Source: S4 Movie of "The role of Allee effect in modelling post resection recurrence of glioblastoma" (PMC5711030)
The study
The authors model how a brain tumour regrows after resection, and film human glioblastoma cell lines in sparse culture to measure how population growth relates to cell density.

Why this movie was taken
It is an example of the time-lapse recordings used to measure cell-covered area over time. It shows GBM1 cells, a line established from a giant cell variant of glioblastoma multiforme, untreated, in medium with 10% serum on uncoated plastic. Single panel, phase contrast, 10x objective. The blue overlay is not a fluorescent marker: it is the area that the segmentation software, a threshold on local intensity variation, counted as occupied by cells. Images were collected every 10 min; the printed clock runs from 0 h to 44 h. Scale bar 100 µm. Dishes in the study were seeded at 3 to 100 cells/mm2; the density for this dish is not stated.

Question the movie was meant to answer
How does the area covered by cells change over time in a sparse culture, and how do the cells behave meanwhile?

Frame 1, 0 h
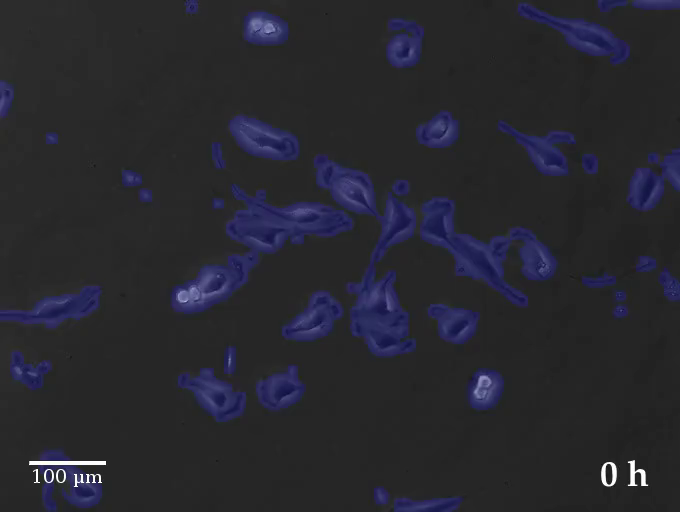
These are human glioblastoma cells growing on plastic, where they probably hold on through integrins bound to adhesive proteins adsorbed from the serum. Such cells crawl by pushing out actin-driven protrusions at the front and pulling in the rear, and serum growth factors keep them cycling. To divide, a cell rounds up, splits, and its daughters flatten again. Covered area therefore sums division, spreading and loss, and dips when cells round up or overlap; the experiment asks how it grows when neighbours are few.

The population is now sparse, attached and already proliferating. Roughly 30 cells occupy the field, about 50 per mm², with most of the substrate free. Shapes range from long bipolar spindles to broad, ruffle-edged polygons, suggesting cells at different stages of spreading and migration. Near the centre, several cells touch or reach each other through thin processes, so local density is uneven despite the low average.

Three pairs of small, round, phase-bright bodies are probably daughters at or just after cytokinesis; if they flatten, that reading holds, whereas dying cells would bleb or stay round. The mask includes a margin around cells and small fragments but misses parts of the thinnest processes, so it approximates true cell area.

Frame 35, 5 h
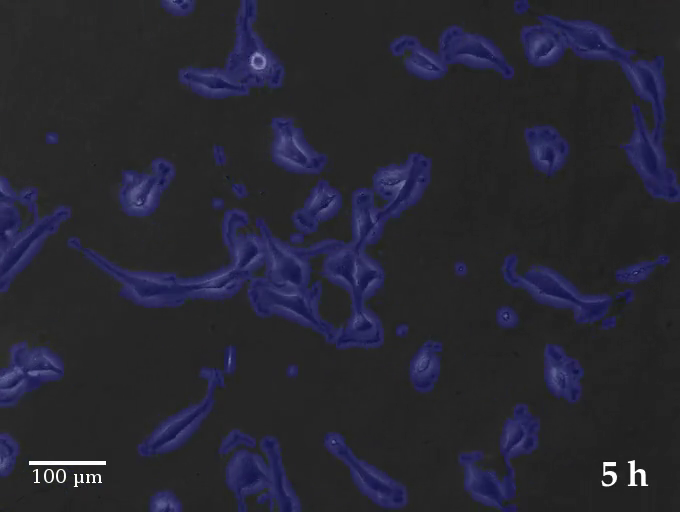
The population is dividing and rearranging quickly. The three bright pairs lost their rounded form within about an hour and gave way to flattened cells, supporting the cytokinesis reading. The left pair was probably replaced by two spread cells still joined by a thin strand. More pairs formed and flattened near the centre, so division continues. I count about 40 cells against 30 before, though some probably crawled in from outside the field.

Migration is just as active: cells travel several body lengths, alternately stretching into spindles and shortening, as expected from protrusion followed by rear retraction. Several central cells, isolated at 1 h, have joined into a branching chain, which keeps changing shape. This could reflect adhesion or merely chance encounters between motile cells.

Covered area has risen by about two fifths, from roughly 15% to 21% of the field. That is slightly more than the cell count, as expected if daughters flatten and overlapping cells pull apart, but most substrate is still free. One rounded cell near the top has stayed bright for about 2.5 h, the last half hour or so as a tight sphere, without visibly splitting; it may be in prolonged mitosis, or detached or dying.

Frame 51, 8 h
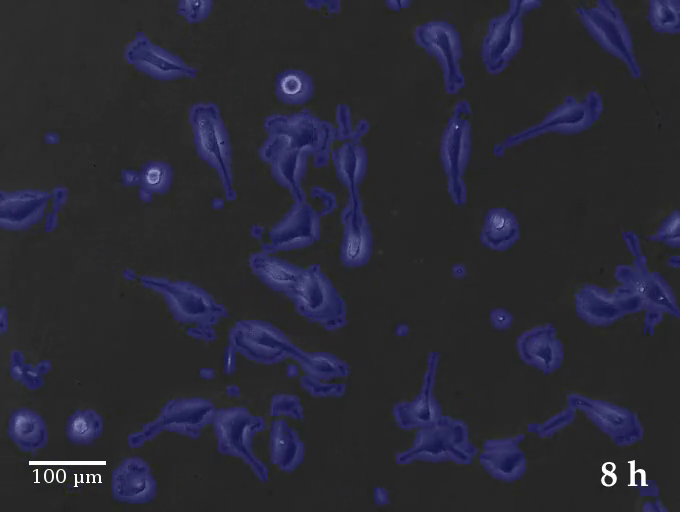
Migration now reshapes the population more than growth does. The central chain has pulled apart into short files, pairs and single cells within three hours, so its contacts were transient. These cells can evidently release neighbours readily, probably because crawling forces exceed weak adhesions; simple chance encounters fit equally well. Many cells have a broad leading end and a thin trailing process, typical of polarised crawling.

One spread cell left of the former chain rounded up into a phase-bright sphere in under an hour, leaving small remnants beside it. This probably marks entry into mitosis, with focal adhesions disassembled and the cortex tensed, but it has not yet split. Other cells have also rounded.

The persistent bright body near the top moved with a spread skirt around it, then became a lone sphere. Uninterrupted mitosis since 5 h is therefore unlikely; a stressed or poorly attached cell remains possible.

I still count about 40 cells, with no obvious gain in area: rounding offsets spreading, and cells cross the field edges.

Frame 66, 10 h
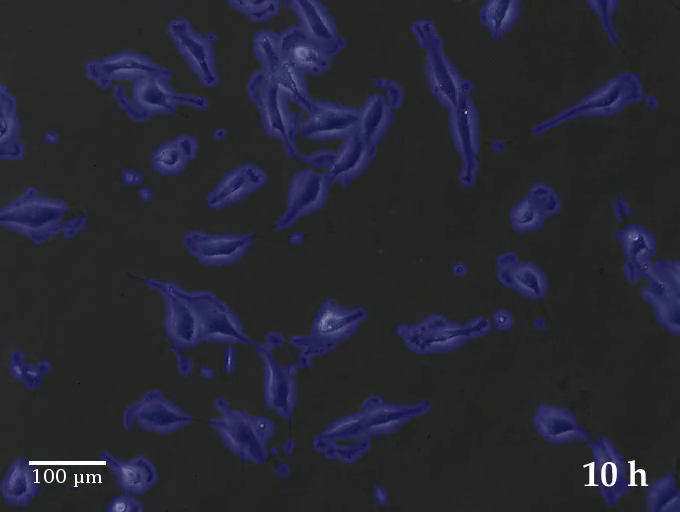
The sphere left of the former chain has now produced two cells, supporting the mitosis reading. It elongated, its two ends spread in opposite directions, and for a time only a thin strand joined them, probably an intercellular bridge pulled out as the daughters crawled apart. Within about two hours they are separate, small cells. Traction tearing one cell in two is possible, but the preceding rounding favours division.

Rounding alone is not proof of mitosis, though. A cell below the chain rounded up just as the thin strand to its neighbour gave way, then spread again as a single cell within about half an hour. Recoil and brief loss of adhesion fit best; in other cells, losing part of their adhesion is enough to trigger active rounding outside mitosis (PMC10165398).

The persistent bright body near the top blebbed, pushed out protrusions and reached its neighbours, so it is evidently alive. By about 10.3 h two bodies lay where one lone sphere had been: a spread cell and a smaller round one, joined by a fine strand. A late division is therefore probable, though overlap hides the cleavage. Neighbours have gathered into a looser ring-like cluster there, while pairs elsewhere separate. I still count about 40 cells, without a clear gain in area.

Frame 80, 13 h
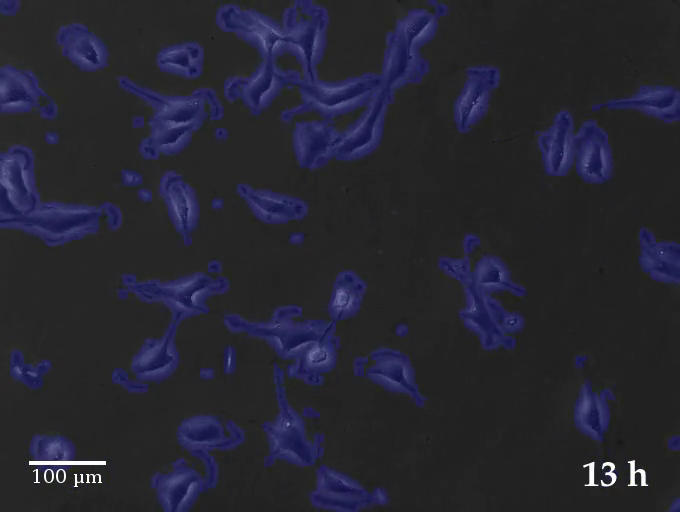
One cell near the centre has completed division. A spread, ruffled cell at 10 h rounded into a bright sphere, stayed round for at least half an hour, then cleaved in two. The daughters began spreading within about 20 minutes and crawled apart, still joined by a thin, taut strand, probably the intercellular bridge before abscission. Tight rounding followed by two similar, promptly spreading halves makes this the clearest mitosis so far.

A similar-looking link can form without division. A neighbour of the dividing cell met the cell below it, and the pair drew a process out between them as they separated. The process has thinned at its upper end but has not clearly released, so the contact holds against some traction.

The two bodies left by the persistent bright cell near the top have flattened into the cluster, so both are attached and spreading. That cluster opened into a branching network and gained one cell from a spindle-shaped pair that separated. With about 40 cells still, there is no clear gain in area.

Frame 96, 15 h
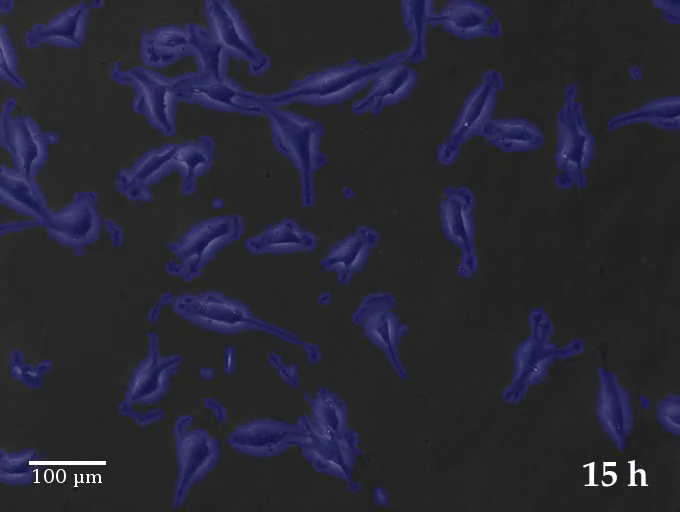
The recent division near the centre has run to apparent separation. The strand between the daughters was lost within about 20 minutes of 13 h, consistent with abscission, though a bridge too thin to resolve could persist. The upper daughter stayed compact for about another hour, then lengthened, drew in again and pushed out new protrusions. The neighbour's long process let go at its upper end about half an hour after 13 h, leaving a tail on the lower cell. The lower daughter crawled down and joined that tailed cell, which then lost the process and left a fragment behind, as expected when rear adhesions outlast the membrane's connection to the body.

Contacts keep turning over. At left, two cells met again, drew out a long tether and released it. At right of centre, a cluster resolved into two cells that pulled a strand between them and parted by well over 100 µm. Near the right edge, one member of a pair switched to a new neighbour.

I see no new cleavage and still about 40 cells, and no tightly rounded cell has appeared since the recent division. Stretching, contraction and traffic across the edges probably hide any small net growth.

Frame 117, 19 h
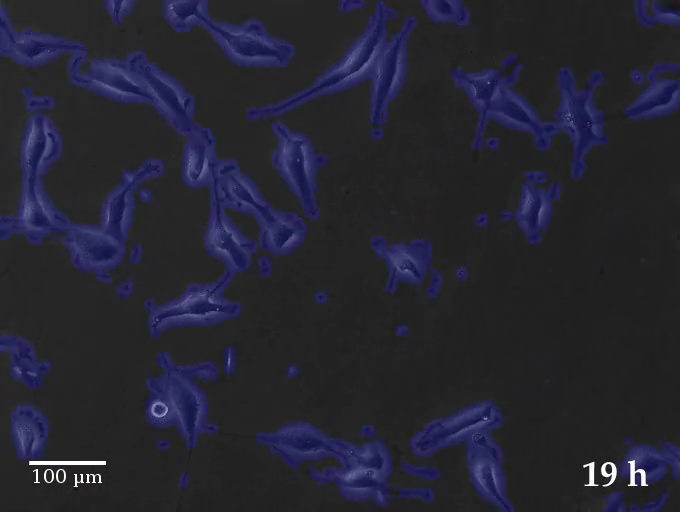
Migration keeps swapping neighbours without adding obvious cells. The pair left of centre drew out a thin strand and separated within about an hour; one member then joined the broad cell at left, the other a new central cluster. That cluster formed from cells that were apart at 15 h and by 19 h had loosened into a chain, which two cells leaving the upper network extended. Contacts therefore form and break over hours. Chance meetings plus weak adhesion would suffice, though attraction is not excluded.

The lone tailed cell near the centre kept its long rear process until about 18 h, then lost it and became compact, leaving a small fragment. The front probably advanced while rear adhesions held, until contraction overcame them.

At lower left, one of two touching cells went from spread to a bright sphere within about half an hour. Mitotic entry is likely, but brief detachment or death remains possible. I see no cleavage, still roughly 40 cells and no clear gain in area; open substrate at right shows that free space alone does not ensure rapid filling.

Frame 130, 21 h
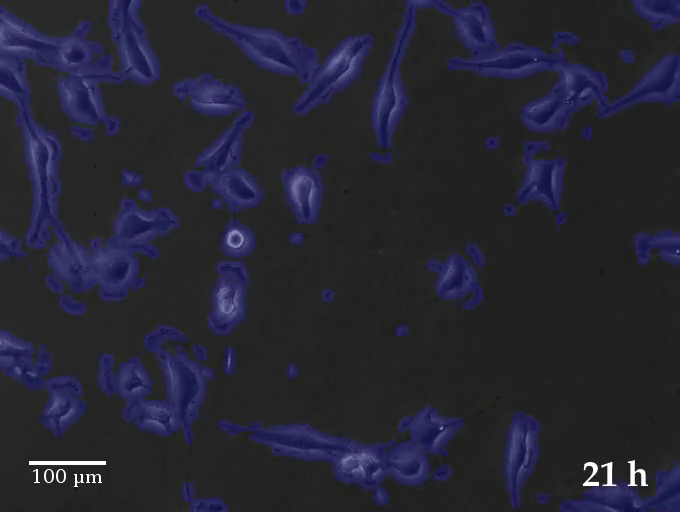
The population has entered a cluster of divisions. The sphere at lower left dulled, and by about 20 h a cleft separated two flattening cells, which then parted beside its neighbour; this confirms mitosis. The clearest case is the spread cell below the central chain. It rounded up within about 10 minutes, stayed spherical for about 40 more, then cleaved into two similar bodies; its daughters are now flattening but remain close together. A cell in the lower cluster also rounded and became a two-lobed bright body, probably another division.

One chain cell has just rounded, leaving a thin strand toward its former neighbours. This could be a retraction fibre or a stretched contact; mitotic entry is likely, but no split is visible.

The first bright pairs were seen about 20 h earlier and no tightly rounded cell appeared between about 12.5 and 18.5 h. Partial synchrony is therefore possible, although chance is not excluded without tracked lineages. I count slightly more than 40 cells; covered area has edged up from about 24% to 26% of the field.

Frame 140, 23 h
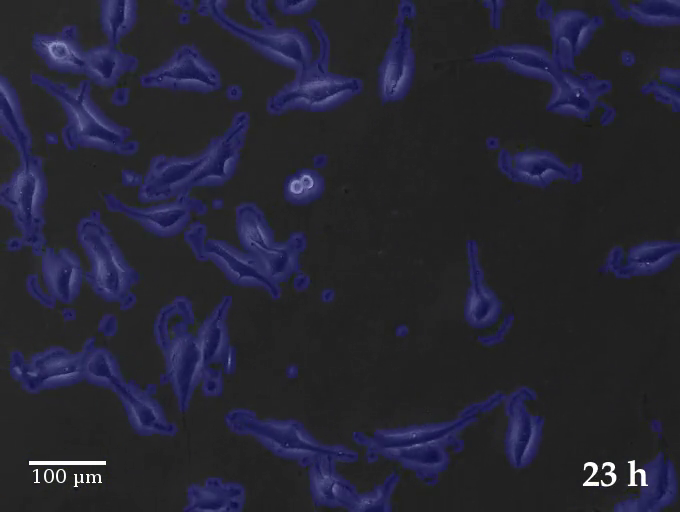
The cluster of divisions is now adding cells. The chain cell that had rounded by 21 h pinched into two lobes about 20 minutes later and gave way to flattened cells within the next 40 minutes or so, confirming mitosis. The isolated cell to its right then contracted, became a smooth sphere and cleaved; its daughters are still round, as expected before focal adhesions rebuild. A cell at upper left is now brightening and shortening, perhaps entering mitosis.

Earlier daughters are dispersing. Those from the division below the chain parted within about an hour: the upper joined the newest daughters, the lower the tall cell at lower left. The two small cells at lower left also pulled apart with a process between them.

The lone cell at right polarised from multipolar to teardrop, trailing a long tail behind a thin front lamella. I count roughly 45 cells; covered area may be slightly higher, but the right side stays largely empty.

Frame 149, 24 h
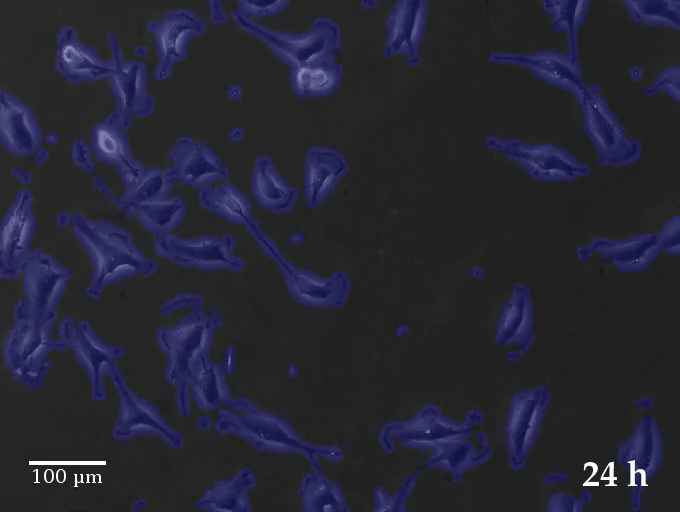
Divisions continue, mostly in the crowded left half. The isolated cell's daughters flattened within about an hour into two separate fan-shaped cells, completing that mitosis. A spread cell at the base of the upper network contracted into a bright sphere and cleaved into two lobes that are already dulling as they begin to reattach. The upper-left cell also became a sphere, then two-lobed, so mitosis is likely, but I cannot assign both daughters where they touch neighbours.

A spindle at left stretched to the central cluster, then abruptly shortened into a bright body with thin strands fore and aft. This could be mitotic rounding or recoil; only a later split would decide.

Two central cells drew a tether over roughly 100 µm that still holds. The lone teardrop cell at right lost its tail, left a fragment and became a compact spindle, consistent with rear detachment. I still count about 45 cells with no clear gain in area; rounding temporarily offsets the new daughters' spreading.

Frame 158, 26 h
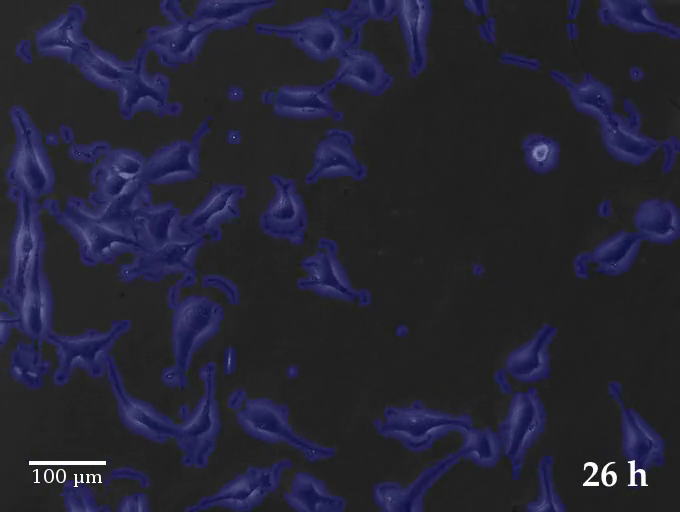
Cells on the left that rounded around 24 h are completing division. The spindle that shortened into a bright body by 24 h was entering mitosis, not just recoiling: it became a sphere, stayed round for about 40 minutes, elongated, then flattened into two daughters with a bright cleft between them. Daughters at the base of the upper network have spread into two cells still linked by a process, and the upper-left pair now extends a three-cell chain, supporting division there.

The isolated spindle at upper right rounded within about 20 minutes and stayed spherical for about half an hour. It briefly looked two-lobed but is one irregular bright body again, so mitosis, blebbing and poor adhesion all remain possible.

The central tether released within about an hour; its lower cell recoiled and became multipolar, while the upper joined a cluster now tightening at left. The fan-shaped sisters touched again, then parted, so kinship does not hold them together. I count 45–50 cells; covered area has risen from about 27% to 30% of the field as earlier daughters spread, though clustering and overlap hide some growth.

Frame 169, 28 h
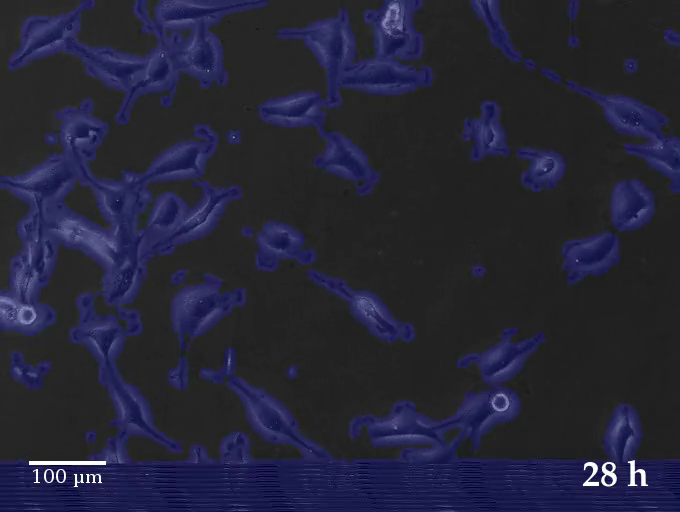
The population is still dividing rapidly. The isolated upper-right body spread into two small cells that pulled apart, first linked by a strand; this settles it as mitosis.

At the left edge, a spindle rounded within about 20 minutes, cleaved about half an hour later and flattened soon after. A neighbouring cluster cell repeated this: it became a sphere with a thin, probably retraction-fibre, attachment, split into two lobes and is now spreading as an elongated, bright pair. A cell near the top has also rounded and become two-lobed. Fresh spheres at far left and lower right probably mark mitotic entry, but neither has cleaved.

Divisions occur in both clustered and isolated cells, so contact neither blocks nor is needed for proliferation here. The bottom band, wrongly masked as cells, is a corrupted image strip: any jump in measured area there is not growth.

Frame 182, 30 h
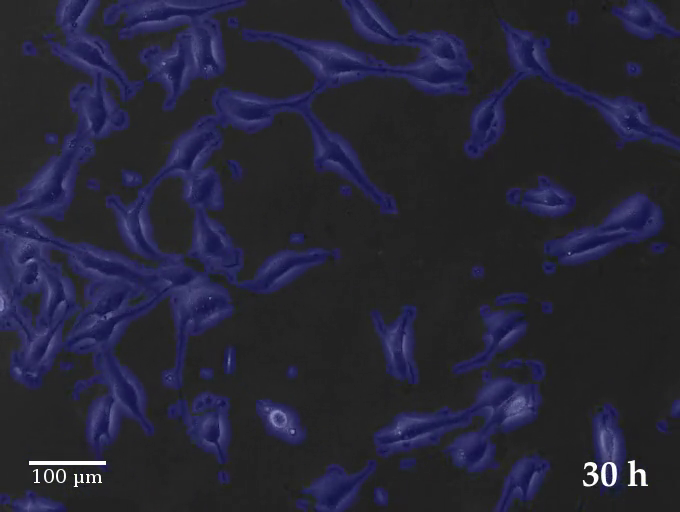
The population is finishing divisions while most other cells crawl and spread. At far left, the bright cluster cells flattened within about 1.5 h into a mesh of thin cells, as expected when daughters rebuild adhesions. The fresh sphere there became two-lobed at about 28 h, and within the next hour or so its daughters lay side by side and then drew apart. The two-lobed body near the top gave way to two spread cells, supporting division.

The lower-right sphere also became two-lobed, about 40 minutes after it rounded. Its lobes then overlapped, leaving what looked like one round, bright cell beside an extending process until about 30 h, when it began to dull and spread. Division is therefore likely, with one daughter slow to flatten. A long spindle at lower left, meanwhile, contracted into a bright body within about 20 minutes, probably entering mitosis.

The small upper-right daughters parted, and one joined a passing spindle. In the left half, cells now meet through long processes in a branching network. I count about 50 cells; covered area has risen slightly, from about 30% to 32%, discounting the corrupted strip at 28 h, although overlap hides part of the gain.

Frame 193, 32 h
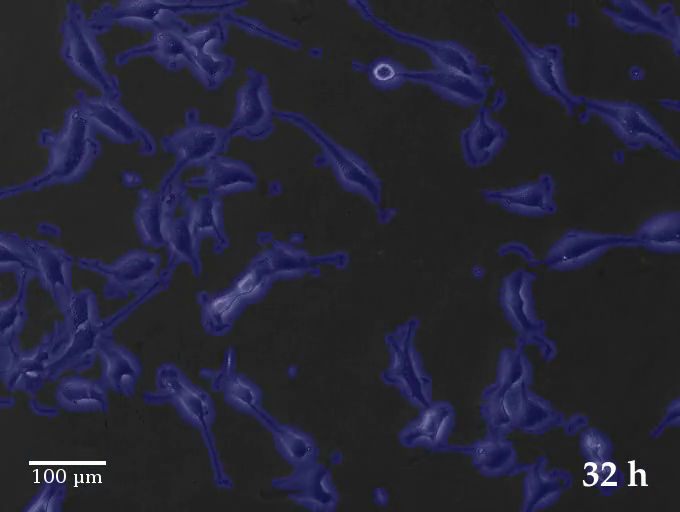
The population keeps dividing. The bright body at lower left became two-lobed within about half an hour, then elongated into two crawling cells still joined by a process, confirming mitosis. At lower right, where one sphere had lain beside a neighbour, two flattened cells now lie next to that neighbour, supporting division there too.

A broad cell at the edge of the left network gives the clearest sequence. It rounded within about 20 minutes, stayed spherical for at least half an hour while losing its long tail, then cleaved. Its daughters are already flattening side by side, presumably rebuilding adhesions. A cell near the top left also rounded and became two-lobed before spreading into a probable pair.

At top centre, a long spindle collapsed into a sphere within about 20 minutes, apparently leaving its rear process behind as an isolated strip. Mitotic entry is likely, but it has not cleaved.

Meanwhile, the left network is loosening as cells pull apart, some still tethered. I count slightly more than 50 cells; area has not grown, as rounding and compact daughters offset spreading.

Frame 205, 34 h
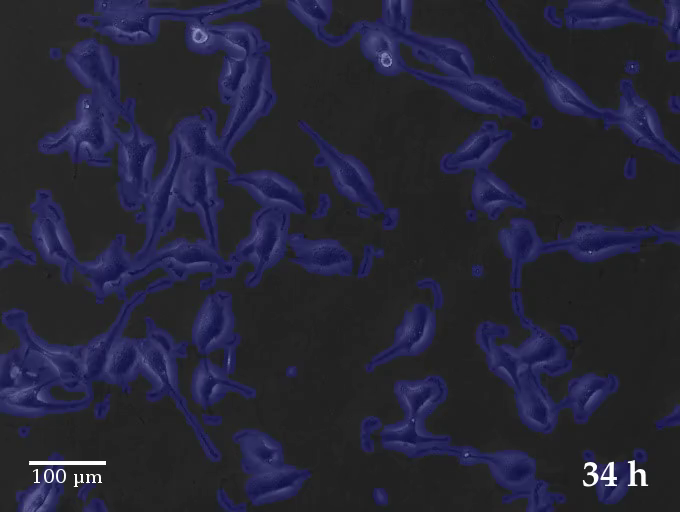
The population is still adding cells while recent sisters disperse. The top-centre sphere cleaved within about 20 minutes and spread, confirming mitosis. A cell at lower centre did the same: it rounded, became two-lobed about 30 minutes later, then flattened into two cells still joined by a thin strand with a bright spot, possibly an intercellular bridge.

The broad cell's daughters did not stay side by side. They crawled apart, drew a long link between them and lost it after about 1.5 hours, consistent with abscission, though release of a stretched contact looks the same. The upper one joined the left network, which reorganised into longer arcs as cells elongated and met.

At upper left, a cluster cell rounded and has not cleaved, so mitosis is only probable. At top centre the lower daughter, stretched away from its sister on a strand, collapsed within about 10 minutes into a small bright body and recoiled toward her. Lost adhesion is the likely cause, though damage is possible.

I count about 50–55 cells; covered area has risen from about 31% to 34% of the field, while much of the centre and right remains open.

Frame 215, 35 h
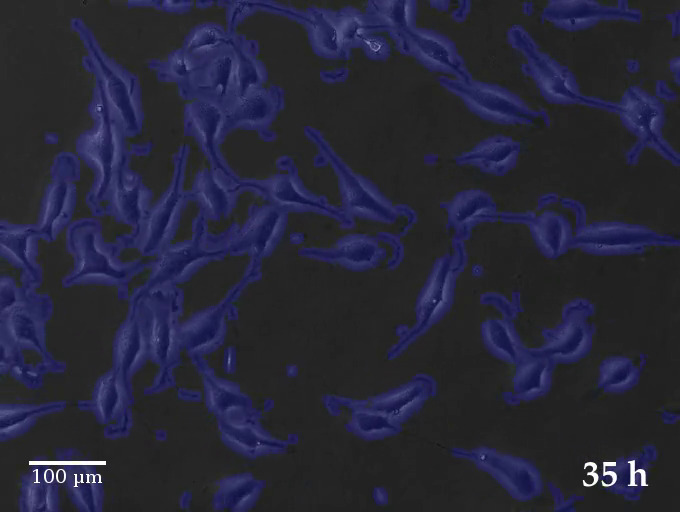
The population is mostly crawling and swapping partners while one more division finishes. The upper-left sphere blebbed and dulled, a cleft divided it about 50 minutes after 34 h, and its two daughters flattened and drew apart within the next hour, confirming mitosis. In the left half, the lower file broke from its far-left neighbours and crept up until it met the network above. Near the top, several cells gathered into a compact cluster while others nearby stretched out. Right of centre, one cell left its trio while another cell joined the chain; such turnover again fits weak, reversible adhesion. A spread cell at the top edge also rounded, then left view before any cleavage.

The lower-centre daughters have not dispersed. Their strand and its bright spot lasted about two hours, then shortened as the sisters came to lie side by side, with the spot against the upper one. This is as expected if one daughter keeps the midbody remnant, though adherent debris could look similar. The small bright body at top centre shrank to a teardrop on a thin thread beside its sister. It has failed to respread, so damage fits better than renewed mitosis.

I count about 55 cells; covered area has edged up from about 34% to 36%.

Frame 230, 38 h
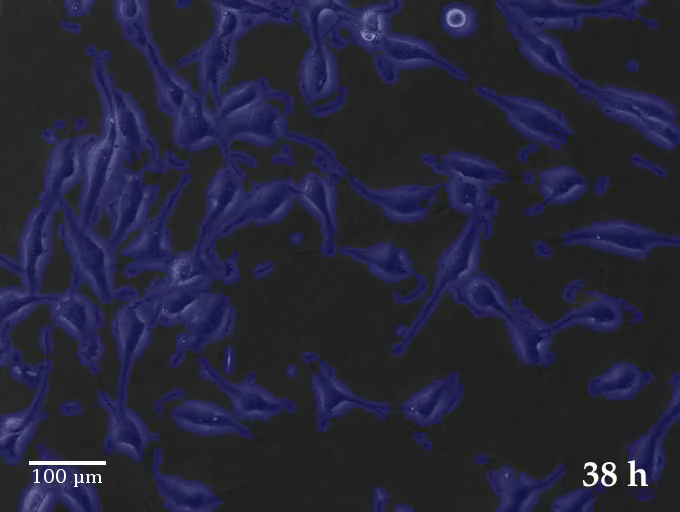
The population is still dividing, again alongside rapid exchange of neighbours. The multipolar cell at the right edge drew in its processes and became a bright sphere within about 20 minutes, stayed round for about 20–30 more, then became two-lobed. Its daughters flattened over the next half hour and now lie stretched alongside a neighbour that had moved in, confirming mitosis. At lower left, a cell at the field edge shortened into a bright sphere, became two-lobed about 20 minutes later, and has since dulled and put out long processes, another probable division. A cell that came in at the top edge has just become a smooth sphere, probably in mitosis but not yet split.

Elsewhere, two overlapping pairs pulled apart: one at lower left, and the lower-centre sisters, still joined by a thin process. The compact upper-left cluster loosened, while the right-hand trio stretched out and joined a neighbouring spindle. Separating overlapping cells exposes hidden area, so coverage can rise without division. I count about 55 cells; covered area has risen from about 36% to 39% of the field.

